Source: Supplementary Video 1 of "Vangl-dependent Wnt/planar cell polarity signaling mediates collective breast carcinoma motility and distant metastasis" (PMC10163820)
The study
The authors raise or lower Vangl1 and Vangl2, components of the Wnt/planar cell polarity pathway, in breast cancer cell lines, tumour organoids and mice, and test what this does to cell movement, invasion and metastasis.

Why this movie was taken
It is the control for films of Vangl2-depleted cells. A confluent sheet of human MCF7 breast cancer cells carrying a non-targeting control shRNA was scratched with a pipette tip and filmed by epifluorescence (20x objective). All cells shown stably express a membrane-associated CFP/YFP FRET biosensor for the GTPase RhoA. Left panel: greyscale fluorescence image (the paper does not say which channel). Right panel: the YFP/CFP ratio in colour, from blue (0.44, low RhoA activity) to yellow (1.13, high). Black areas are pixels removed as background or as bright specks. The scratch runs from top to bottom. One frame every 15 min, from 15 to 720 min. Scale bar 25 µm.

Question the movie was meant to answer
How is RhoA activity distributed across the cell sheet, in relation to the scratch edge, and does this change over 12 h?

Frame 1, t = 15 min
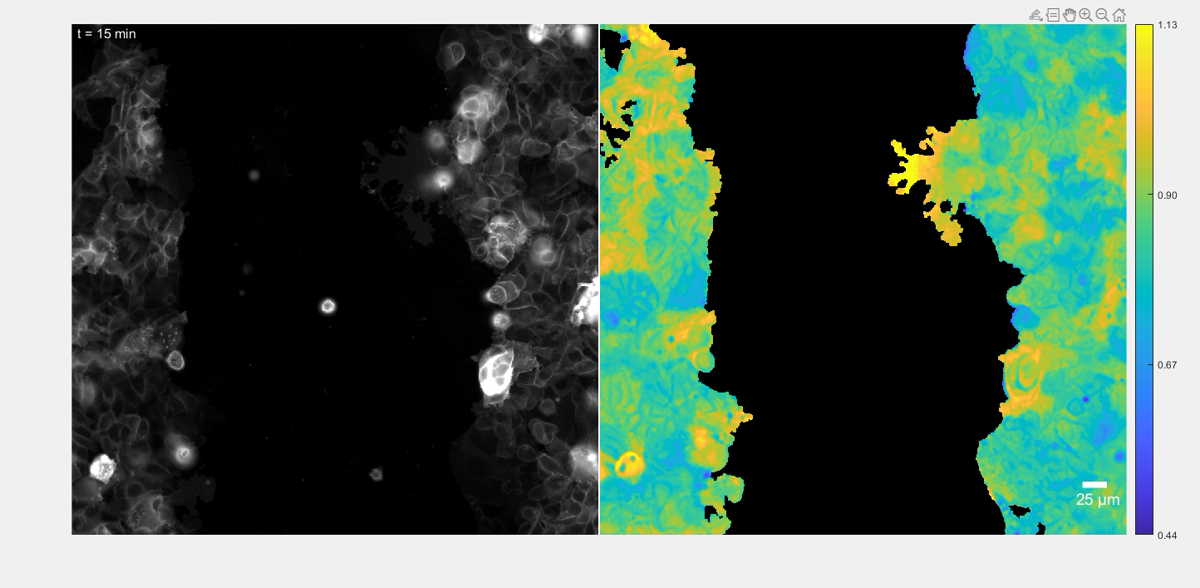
This sheet of MCF7 cells is an epithelium: each cell is held to its neighbours by E-cadherin junctions, seen here as the cobblestone of membrane outlines. RhoA cycles between a GTP-bound active state and a GDP-bound inactive one. Active RhoA drives ROCK-dependent myosin contraction and formin-built actin, so where it is active can help set which cells pull, hold together or protrude. In other systems, Wnt/PCP signalling feeds into RhoA partly through Dishevelled and Daam1. Vangl2 is a core component of that pathway, and these control cells give the baseline against which its loss will be judged.

The scratch has just removed a strip roughly 300 µm wide, leaving two free margins whose cells have lost neighbours on one side. Both sheets are still largely cohesive. Rounded cells at the margins and in the gap are probably loosened or damaged, though some could be dividing. RhoA activity is patchy, with multicellular patches of higher activity amid intermediate or low ones, and the margins include both. No continuous high-RhoA band lines the wound yet. Some protruding edges read high, most strongly a ragged fringe on the right margin, but it is so dim that background error could inflate its ratio.

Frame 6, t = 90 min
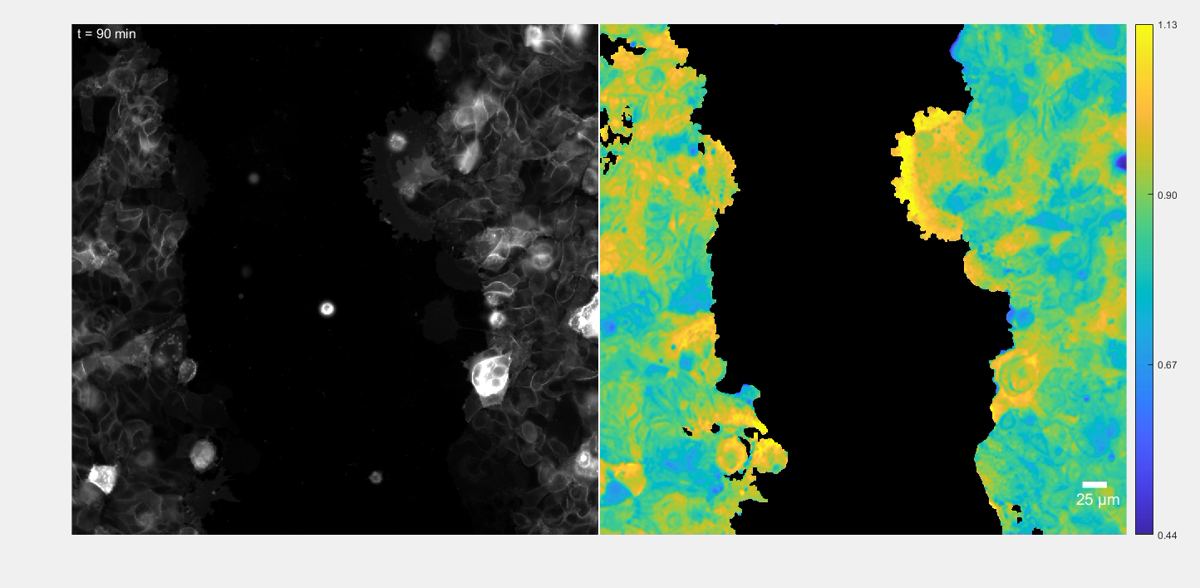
The sheet has begun to respond, but only locally: a few groups of margin cells spread into the gap while long stretches of the edge hardly move. On the right margin, the ragged fringe has filled out into a broad, fan-shaped lamella. Its widest reach has hardly advanced, so the cells have mainly consolidated ground already explored. One rounded cell there has been carried about 40 µm gapward, and its neighbour has flattened, so some scratch-loosened cells are viable and respreading. Smaller lamellae push out elsewhere on both margins; some are too dim to be kept in the ratio map.

RhoA activity now reads high along the fan's rim and at the spreading left-margin sites, falling inward. The rim could still be inflated by background, though the dim lower right margin reads low, so dimness alone is not enough. In other migrating cells, RhoA is active near protruding edges, where it probably supports formin-built actin and contraction. Quiet margins remain mixed, and the interior is still patchy.

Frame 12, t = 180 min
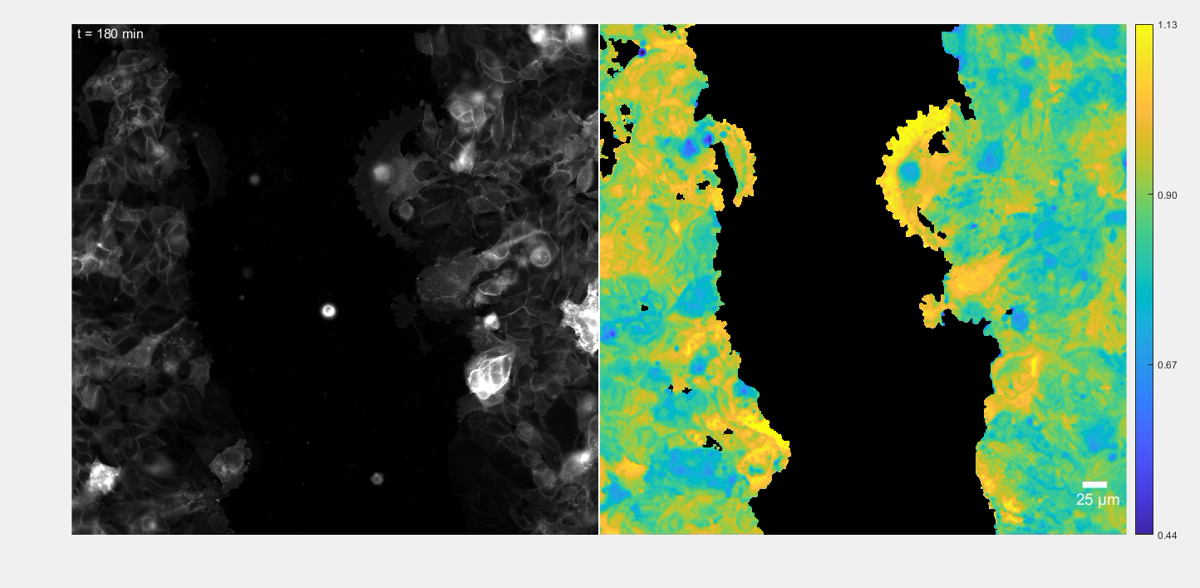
Cells at a few sites are now moving into the gap behind their lamellae, while much of the margin stays put. The right-margin fan has become a smooth crescent whose front advanced about 15 µm. Its round cell body has shifted both gapward and along the margin, and now reads low within a high-RhoA lamella. That fits RhoA being concentrated at the protrusion, though thickness and background could exaggerate the contrast. Slits have opened behind this crescent and the upper left one, so these leaders are either stretching thin or loosening from followers.

Below the fan, elongated cells have slid gapward together, with high RhoA across their bodies, so activity is not confined to the rim. On the lower left, rounded cells have flattened into a wedge with a strongly active tip; its reach barely changed, but the margin beneath filled in.

The dim lower right edge now reads higher without advancing, so a high edge ratio need not mean movement. The interior remains patchy, but the right margin now stands above it: the ratio averages about 0.95 within 25 µm of the edge and 0.86 beyond 80 µm, along most of its length. The left margin's excess is smaller, and neither edge is a continuous band.

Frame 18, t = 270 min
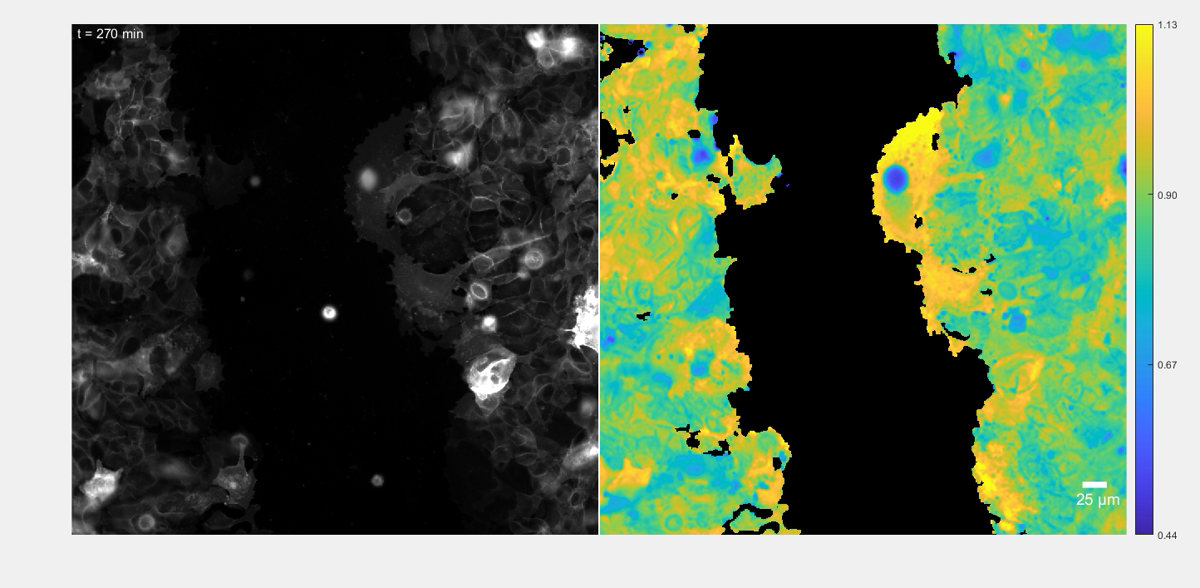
The two leading sites now diverge. On the right, followers have kept up with the crescent: its slits have largely closed and the elongated group below has joined it, making one broad high-RhoA front. That front advanced only about 5 µm, so the cells mostly consolidated, probably through renewed cell-cell contact. The round body moved gapward and reads still lower, but its thickness or a different fluorescence could contribute, so this need not mean RhoA switched off there.

On the left, the crescent became a compact, nearly separate island that reached about 25 µm farther, held to the sheet by thin links. Its ratio fell toward intermediate as it moved, so strong RhoA activity is not required throughout protrusion. The lower-left wedge lost its strongly active tip as a cell at its upper corner rounded up and a notch opened above it, suggesting local retraction.

The lower right rim stays high yet nearly still, again separating edge activity from advance. The interior remains patchy, but along most of the right margin the ratio now falls inward, from about 0.97 near the edge to 0.87 beyond 80 µm. The left margin barely exceeds its interior, so this gradient is one-sided.

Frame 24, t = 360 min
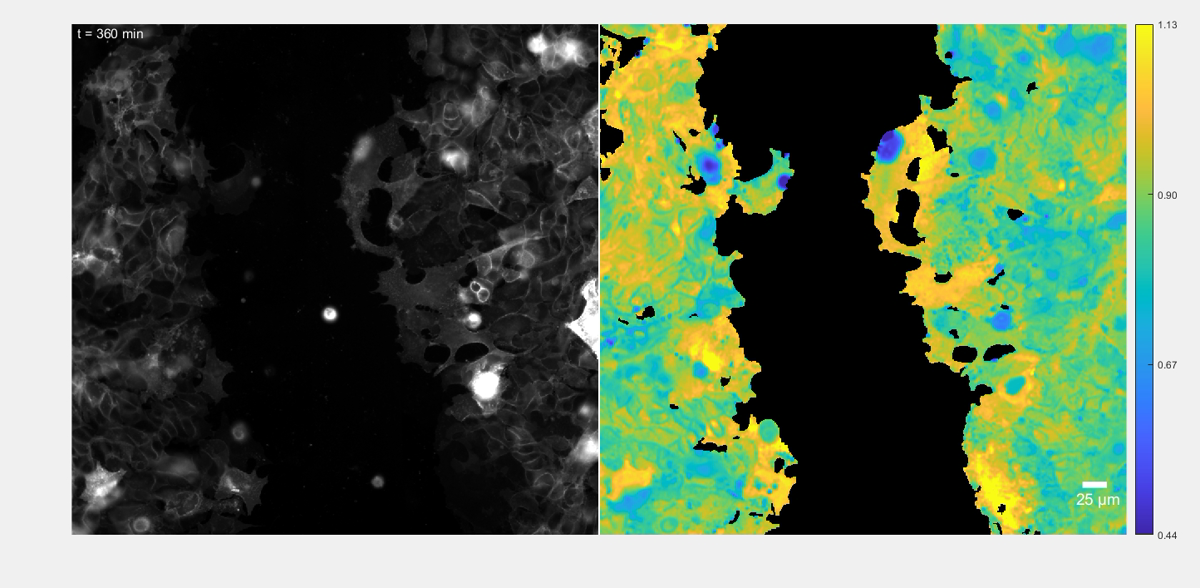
The right-margin crescent is pulling away from its followers, undoing the consolidation of the last interval. Its front gained only about 10 µm, then in the last half hour large gaps tore open behind it, leaving a thin, curved leader tethered at its ends. RhoA stays high on both sides of the gaps, so contraction against weakening junctions is plausible, though stretching alone could do this. Its round body slid about 30 µm along the margin, not forward.

Just below, cells with intermediate RhoA moved farther, roughly 30 µm, also opening rounded gaps. The left island crept on at intermediate-to-low ratio (its very low tip is a separate round body it reached). At the lower left, a fairly high-RhoA protrusion extended, thinned into branches and withdrew within about an hour, so high activity accompanies retraction too.

The lower right edge, long high and still, has now advanced nearly 10 µm. High-ratio patches grew on the upper left, leaving its edge little different from its interior, whereas the right margin still reads above its own interior (about 0.95 against 0.88).

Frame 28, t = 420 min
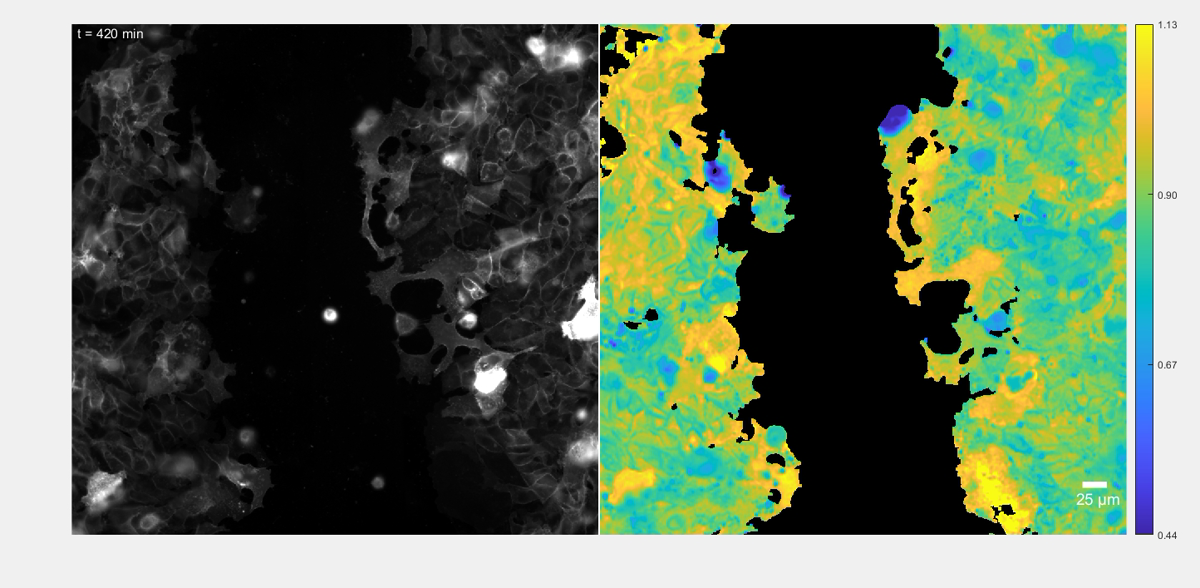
The right-margin crescent has failed as a leader and is being pulled back. Its lower arm collapsed first, then the upper lamella withdrew, so the front has lost about 20 µm, leaving a thin, perforated strip along the sheet. RhoA still reads high there, which fits ROCK-driven contraction, but lost substrate adhesion could also let it recoil, and so thin a strip is open to background error. Its low-ratio round body slid farther along the margin.

Just below, the elongated high-RhoA cells kept their ground and gained slightly, while a tear beneath them widened. The cell between the holes rounded to a compact body on thin strands, as a cell does when it enters mitosis or loses adhesion; it persists in fluorescence although masked from the ratio map.

The left island stretched, then drew in its rear without gaining reach, at intermediate-to-low RhoA throughout. The lower right edge advanced another 10 µm or so with very high RhoA. High activity thus accompanies both advance and withdrawal. The interior stays patchy, and the right margin remains above it (about 0.95 against 0.88), while the left edge and interior are nearly level.

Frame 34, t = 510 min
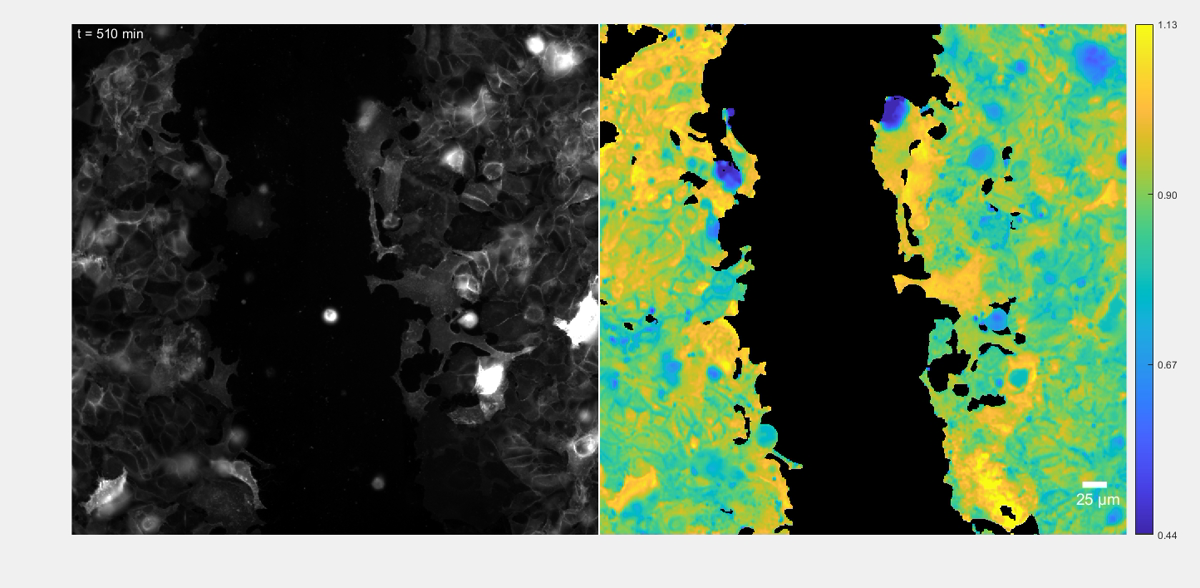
A margin cell has divided. The compact body between the right-margin holes became a sphere by 435 min, pinched into two lobes within about 15 min, and both daughters were flattening back onto the margin by 480 min. Its ratio was already fairly low before it rounded (about 0.83), dipped to about 0.78 while round and rose to about 0.86 as the daughters spread. Cytokinesis needs active RhoA at the furrow, yet no high-RhoA furrow resolves here, perhaps because wide-field light blurs it. Roundness alone does not force a very low reading: the crescent's round body read high when already round at 90 min.

The withdrawn right crescent re-extended its upper lamella about 10 µm, at high RhoA. The elongated group below kept its tip in place while its flanks withdrew, leaving a high-RhoA stalk. The lower-left tip retracted late, leaving a thin strand. The lower right edge advanced about 15 µm even as its rim fell from very high to moderately high, the strongest activity now lying behind it.

The left island is absent from the ratio map because it parted from the sheet: fluorescence shows it drawing in, then respreading by about a quarter. The right margin still exceeds its interior, less steeply (about 0.93 against 0.88).

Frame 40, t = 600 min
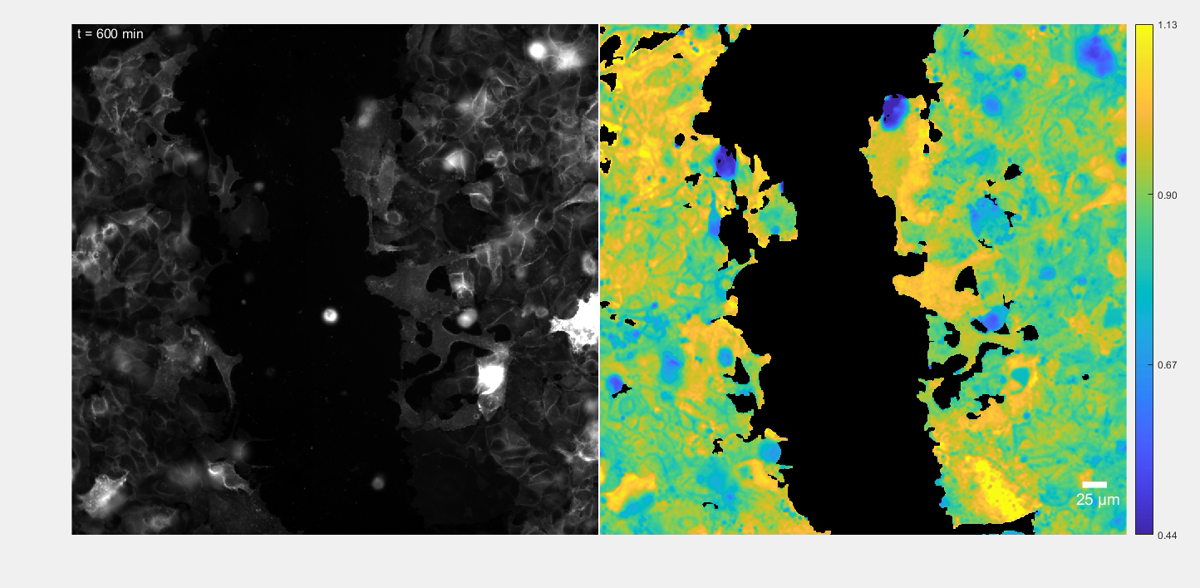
The right-margin leaders are recoupling to the sheet rather than gaining much ground. Most perforations behind the crescent have filled, turning it into a nearly continuous high-RhoA lamella whose front gained only about 5-10 µm. Just below, the elongated group held its tip in place while its stalk thickened into a broad wedge, and from about 555 min a hole opened behind it. That order fits cell bodies being drawn toward an anchored front until rear contacts part. RhoA is uniformly high there, consistent with contraction but not proof of it.

The left island rejoins the ratio map at 525 min, when it touches an elongated margin cell that then holds it by thin links. It is still spread and reads intermediate, higher at its rim.

The lower-left strand withdrew, while the sheet below it spread about 25 µm with a high-ratio edge. A nearby mid-left finger extended at low-to-intermediate ratio, so protrusion does not need strong RhoA activity. The lower right edge gained about 10 µm more while its rim fell to intermediate and its very active zone stayed behind. The interior stays patchy, below the right margin on average (0.89 against 0.93) though only about half that margin shows the difference.

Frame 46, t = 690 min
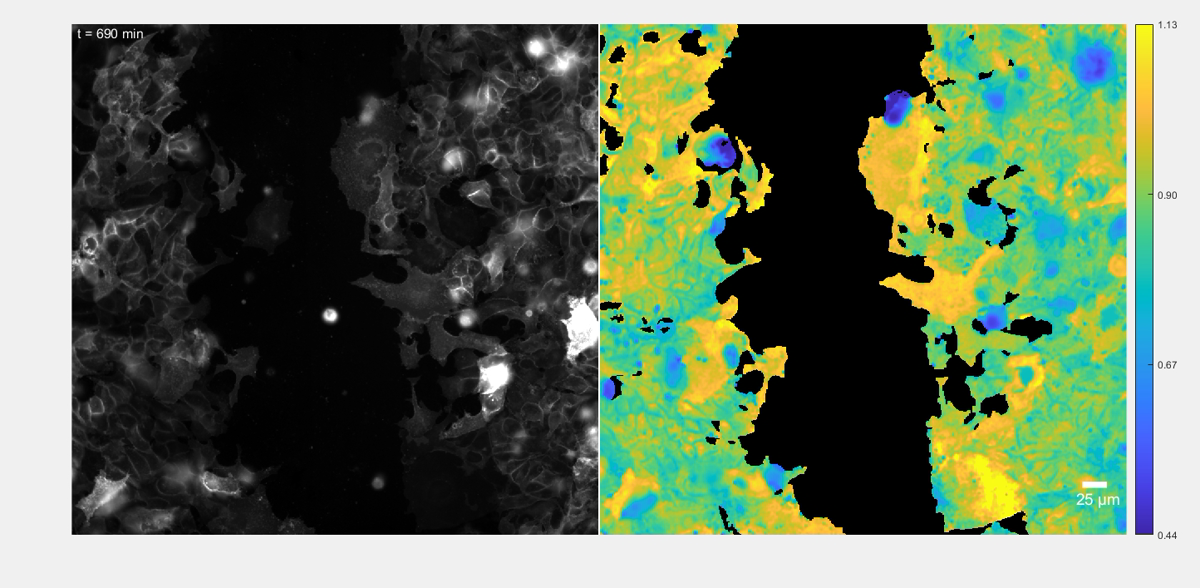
The right-margin leaders now advance while staying coupled to the sheet. The hole behind the elongated group closed within about 30 min, so the parting of rear contacts was temporary. That group then crept about 10-15 µm forward, its front narrowing to a point while its rear stayed joined to followers. The crescent above gained about 5-10 µm as a broad lamella. RhoA stays high across both, compatible with contraction that advances a leader without breaking its junctions. Just below, perforations widen at mostly intermediate RhoA, so high activity does not mark where cells pull apart.

The left island pulled away into the gap; its links stretched to threads after 630 min and it trails a shortening tail, still spread but lost from the ratio map once separate. On the lower left, a finger became a high-RhoA lamella reaching about 20 µm farther; above it, a low-to-intermediate finger withdrew and another extended with a high tip.

The lower right edge, made by a very large, flat, dim cell, gained only about 7 µm and is slowing. Its rim now reads intermediate, while very high activity lies some 50 µm behind, where it could support rear contraction, though so dim a cell is prone to background error. The gap remains open, and the right margin still averages above its interior (0.95 against 0.89).

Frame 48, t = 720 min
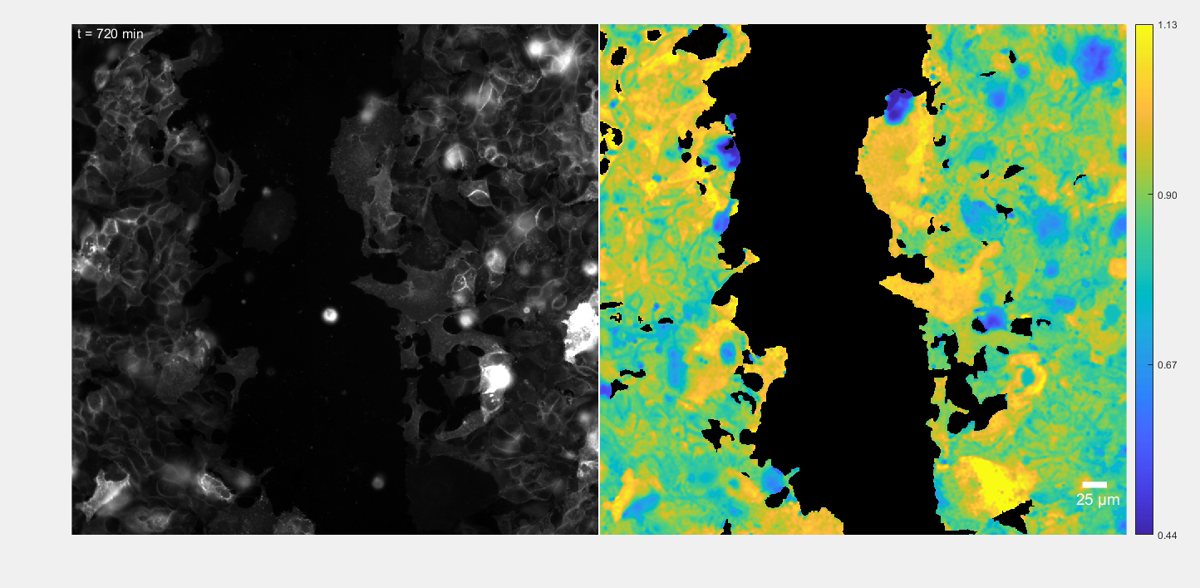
The leading cells hold their ground as the film ends: the right-margin crescent and the pointed group below it neither advance nor withdraw, yet RhoA stays high in both. That fits a balance of adhesion, protrusion and contraction, which a ratio alone cannot separate. Beneath them, intermediate-RhoA cells keep parting. A strand between two perforations is lost and the holes merge, probably as links to neighbours give way. By contrast, gaps behind the crescent mostly fill by 705 min, suggesting neighbours spread there.

On the upper left, a small high-ratio cell leaves the map but persists in fluorescence, so it has not withdrawn. The dim island also remains spread in the gap. At the sheet's top left, a high-ratio edge extends about 10-15 µm, though part may be mask gain.

After 12 h the gap between the sheets averages about 170 µm, down from 280, and is narrowest, about 105 µm, near the lower end. RhoA became high in the main right-margin leaders and some inner patches. There is no continuous edge band, but the right margin averages above its interior (0.94 against 0.89) while the left margin is nearly level. That is the baseline for judging Vangl2 loss.

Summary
MCF7 cells form an epithelium, so closing a scratch means spreading on the substrate while holding on to neighbours. RhoA can drive both contraction and formin-built actin, so its activity alone does not dictate direction. At first (15-90 min) only some margin cells responded. The gap then narrowed from about 280 to 225 µm on average by 180 min, 190 by 360 and 170 by 720, so closure was fastest early. By 180 min a crescent-shaped lamella led on the right and a smaller one on the left. The left one became a nearly separate island by 270 min, later parting, rejoining and parting again. The right crescent tore from its followers at about 360 min and recoiled by 420 min. A margin cell divided by 480 min. By 600 min the crescent had respread and recoupled, and with the pointed group below it crept forward until 690 min, then held. Less conspicuously, the lower right edge advanced about 55 µm, mostly after 240 min, more than the crescent's net gain. The gap stayed open, about 105 µm at its narrowest near the bottom.

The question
RhoA activity is patchy but not unrelated to the scratch. Along the right margin the ratio falls inward: within 25 µm of the edge and beyond 80 µm it is 0.87 and 0.84 at 15 min, 0.95 and 0.86 at 180 min, 0.97 and 0.87 at 270 min, and 0.94 and 0.89 at 720 min. The difference covers most of that margin by 180-420 min and about half at the end, and remains at matched fluorescence. The left margin shows only a small excess, partly because its upper interior is itself high. There is no continuous band. The whole sheet also rises, from a median of 0.86 to 0.89 by 180 min and 0.90 later. High activity accompanies advance, stalling and withdrawal, and some protrusions extend without it; fibroblasts likewise show RhoA activity in both protrusion and retraction, and can protrude with little [PMC4766498]. Thin edges remain vulnerable to background error. In the two Vangl2-depleted companion films the right margin shows no excess at 180 min, but one left margin does, so single films cannot establish what Vangl2 does.

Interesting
Leaders tear from followers and later recouple (360, 420 and 600 min). Junctions may yield to tension and re-form, letting cells explore without leaving the sheet, though the left island finally separates. I am confident of the opening and closing, but not of the cause. E-cadherin imaging with traction measurements and ROCK inhibition would test it.

The lower right front is led by what looks like one flat, dim cell about 100 µm across. Its rim peaks in ratio near 285 min and falls to intermediate by 690 min, while a zone 50-75 µm behind the rim climbs from about 0.8 to 1.1. RhoA may shift from front to rear as the cell moves, but the active zone hardly moves on the dish and the signal is among the weakest in the field, so background could contribute. I am moderately sure of the pattern, less sure that it reports activity. A non-responsive biosensor and phospho-myosin staining would help.

The dividing cell dipped only slightly while round (0.83 to 0.78), whereas the crescent's round body read about 0.94 when already round at 90 min and fell to 0.45 by 420 min while still fluorescent. Roundness alone therefore does not explain the lowest readings; death, acidification or altered YFP are guesses. Separate YFP and CFP images with a viability dye would decide.

